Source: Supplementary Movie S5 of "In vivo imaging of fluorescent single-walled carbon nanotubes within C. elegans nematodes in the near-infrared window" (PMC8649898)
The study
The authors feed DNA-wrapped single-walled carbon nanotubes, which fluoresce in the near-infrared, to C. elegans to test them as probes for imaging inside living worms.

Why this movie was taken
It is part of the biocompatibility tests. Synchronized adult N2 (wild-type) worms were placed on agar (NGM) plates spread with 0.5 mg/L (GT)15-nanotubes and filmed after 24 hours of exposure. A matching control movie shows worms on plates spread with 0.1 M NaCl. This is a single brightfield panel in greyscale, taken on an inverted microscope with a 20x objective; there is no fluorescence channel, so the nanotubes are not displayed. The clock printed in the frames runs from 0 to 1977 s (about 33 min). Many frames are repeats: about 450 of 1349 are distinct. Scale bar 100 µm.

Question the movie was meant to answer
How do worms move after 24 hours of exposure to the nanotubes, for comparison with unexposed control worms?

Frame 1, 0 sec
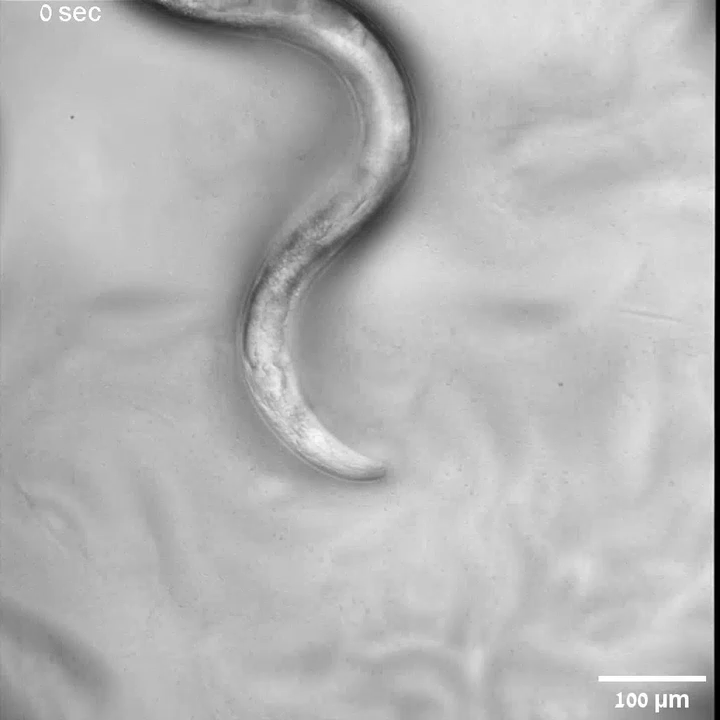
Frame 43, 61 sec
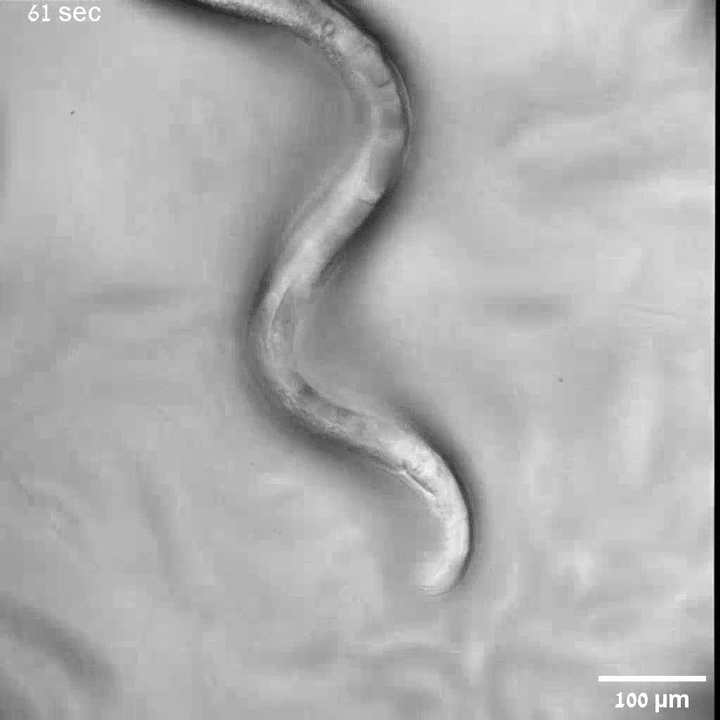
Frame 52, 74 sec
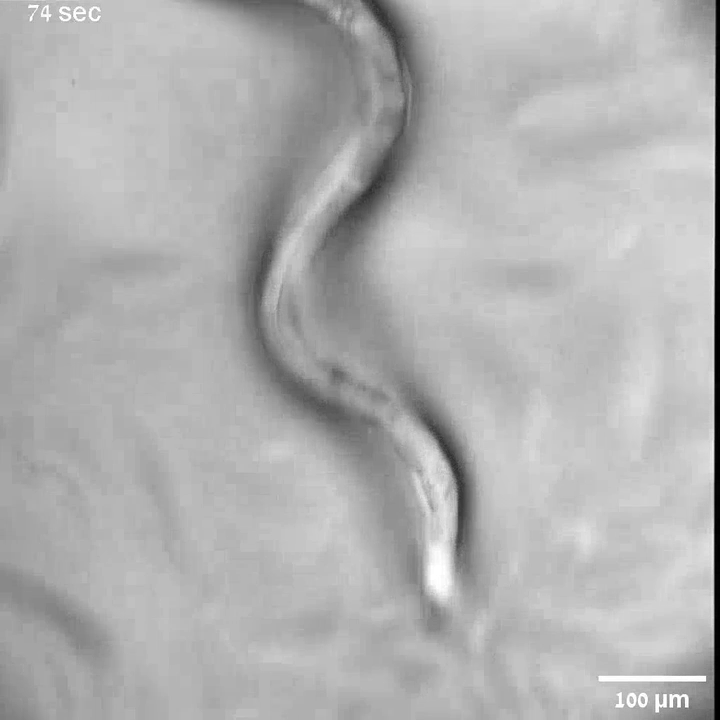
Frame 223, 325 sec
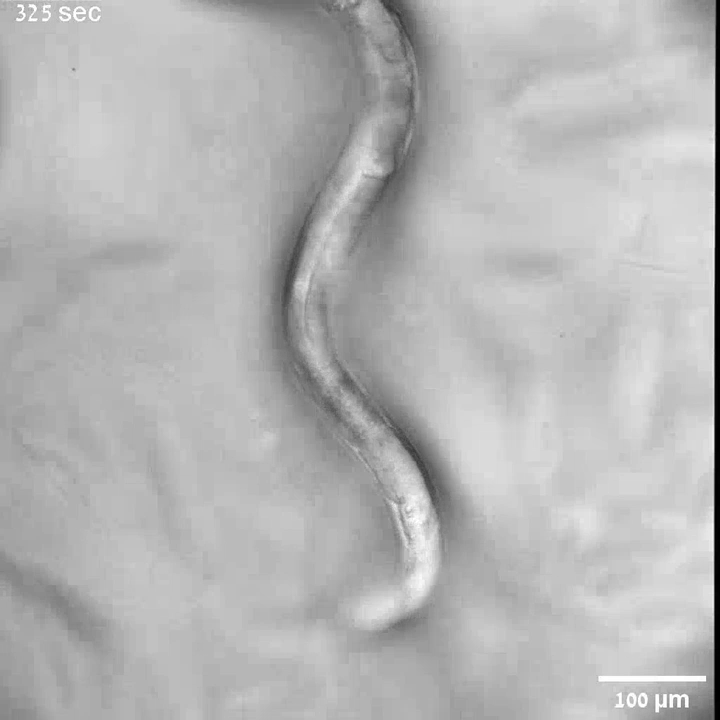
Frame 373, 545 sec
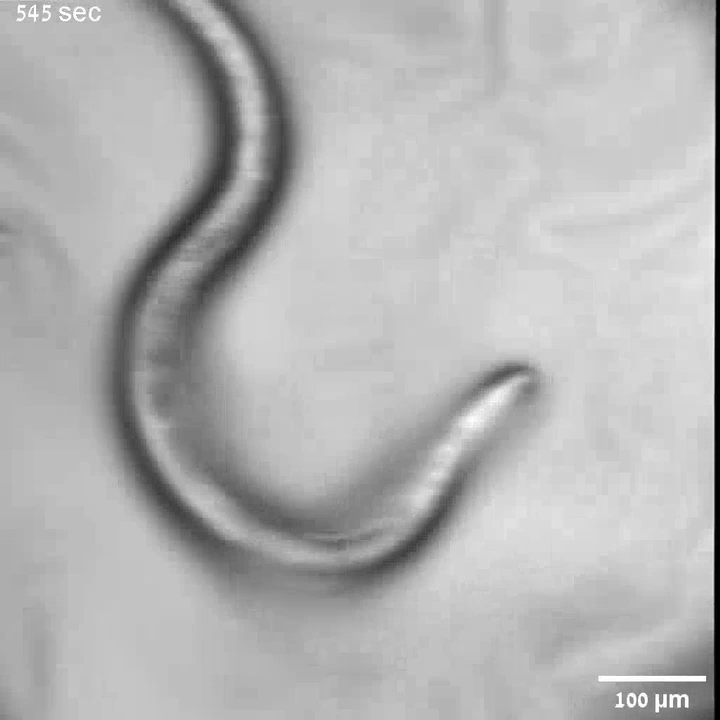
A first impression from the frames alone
Crawling, turning and reversing all look slow together, as if the printed clock were stretched. Bends last about 40 s, the omega turn takes about 30 s, and forward creep is a few µm/s, all much slower than published plate behaviour, yet the choreography is normal and the control movie shares the slowness. A biological defect would not be expected to slow head swings, turns and reversals alike in an unexposed worm. A mis-set interval is a simple alternative; cold, dryness or surface drag are others. If the clock is wrong, every absolute speed taken from these movies is wrong, though exposed-to-control ratios survive if both share the error.

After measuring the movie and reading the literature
Printed clock probably runs 10–18 times too slow
The worms look ten to twenty times too slow only if the printed clock is believed: two sister movies with the same frame numbering, stamped 60 milliseconds instead of 1.1 seconds per source frame, show similar movement per frame, so the time label is probably wrong and the worms ordinary.

A crawling worm is a rough clock of its own. By the printed seconds, this nanotube-exposed worm creeps at about 4 um/s and straightens its head over half a minute, although posture and choreography are normal. The decisive test, file metadata or a well-resolved biological rhythm, could not be run. What follows is a comparison among movies.

Two sister movies, the 4-hour exposed and control worms (S3, S4), are stamped 240 ms between displayed frames, not 4.4 s. Compared stamp by stamp, both kinds count the same hidden source frame, at 60 ms in S3/S4 and 1.1 s here, down to the same irregular jumps at displayed frames 125 and 375. Six of eight brightfield movies carry the 1.1 s label. The labels differ 18.3-fold.

The worms do not. Body displacement per displayed frame, stage motion removed, is 16.9 um here, 15.3 and 25.3 in S4 and S3, 19.7 and 24.0 in the 4-day movies, and about 44.7, poorly bounded, in the 24-hour control. By the printed clocks, worms crawl at 64-105 um/s in 2 of 2 movies with the 60 ms label and at 4-10 um/s in 4 of 4 with the 1.1 s label, controls included. Published wild-type means are 129-147 um/s, with rare individuals as slow as 4. At 60 ms this worm would move at about 70 um/s and its control at about 186.

An egg lying still gives a second, weaker clock. Its interior stays correlated at 0.95 over 704 printed seconds, and early and late averages at 0.973, about what a synthetic half-pixel rearrangement gives. Early embryonic cells divide every 25 min on average, so a live early embryo should have changed more. But this is one egg of five single eggs tried; the other four were spoiled by focus, compression or passing worms, and a dead or arrested egg would look the same.

Against the reading: movement per frame varies up to three-fold between movies, the label is confounded with filming session, and bend, turn and reversal durations were not measured separately. Real slowing by cold or drag in every 24-hour and 4-day movie, exposed or not, remains possible; I give it 14%. Toxicity cannot explain slow controls.

Seen: shared numbering, two labels, similar movement per frame. Inferred: which label is wrong, and by how much; 60 and 110 ms both give normal speeds. Untested: how the error arose.

The paper gives no speeds or intervals for these movies and its Fig. 2 uses S3/S4 and egg counts, so its claim of similar mobility does not rest on the clock. Comparing 4 h with 24 h by the stamps would invent a near-paralysis.

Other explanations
1. Clock right and all worms in S5-S8 truly about 10-20-fold slower (cold, dry agar, drag, starvation): about 0.14. For: rare individuals are that slow; cold would slow egg and behaviour together; the label is perfectly confounded with session. Against: it must strike exposed and control at 24 h and 4 days, not at 4 h, by a factor that restores S3/S4 movement per frame.
2. Nanotube toxicity as cause of the shared slowness: about 0.01. For: carboxylated nanotubes cut body bends by up to 41%. Against: unexposed S6 and S8 are slow by the clock, and S6 moves most per frame.
3. S3/S4 label too short and 1.1 s true everywhere: about 0.04. Then 4 h worms would also crawl at only about 3.5-6 um/s.
4. Repeated frames or selective stills: rejected; repeats are 3:1 padding and the clock steps evenly over 450 distinct frames.
5. Dead, unfertilised or arrested egg, or too little 20x detail: weakens the egg test only; not excluded.
6. Where 1.1 s came from (for example the 1 s near-infrared exposures): untested.

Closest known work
Nearest opened: PMC4814519, N2 crawling speed with and without food; supplies the benchmark that the printed clock violates; says nothing of this dataset. PMC8834598 (opened): carboxylated nanotubes for 24 h lower head thrashes and bends by 23-52%; a different coating, far smaller than 10-18-fold, and relative to normal controls. PMC10070942 (opened): early embryo cell cycles 12-49.5 min, mean 25.2. PMC13686540 (abstract only): absent pixel size and timestamps hinder reproduction; same class of problem. No corrigendum found. Left as new: only the note that the clocks of these movies conflict.

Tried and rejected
Stage-pan length as a human clock: median 2 frames in S3, S4, S6 and 4 in S5; fits one interval but too loose to count. Worm-mask overlap against lag: depends on what is in view; S5 loses overlap faster per frame (.79 at lag 1) than S4 (.93), neither for nor against. Egg pair in S5: .937 at lag 20, .898 at lag 40, confounded by focus. Eggs of S3, S4, S7, S8: unusable, and the S4 egg at 240 ms decorrelates faster than the S5 egg, so egg stability cannot be compared across movies. First stage/worm separation lost most S6 frames; relaxed rule used. Reciprocal frame-rate error (1/4.4 = 0.227 s) dropped once the 1.1 s rule fitted.

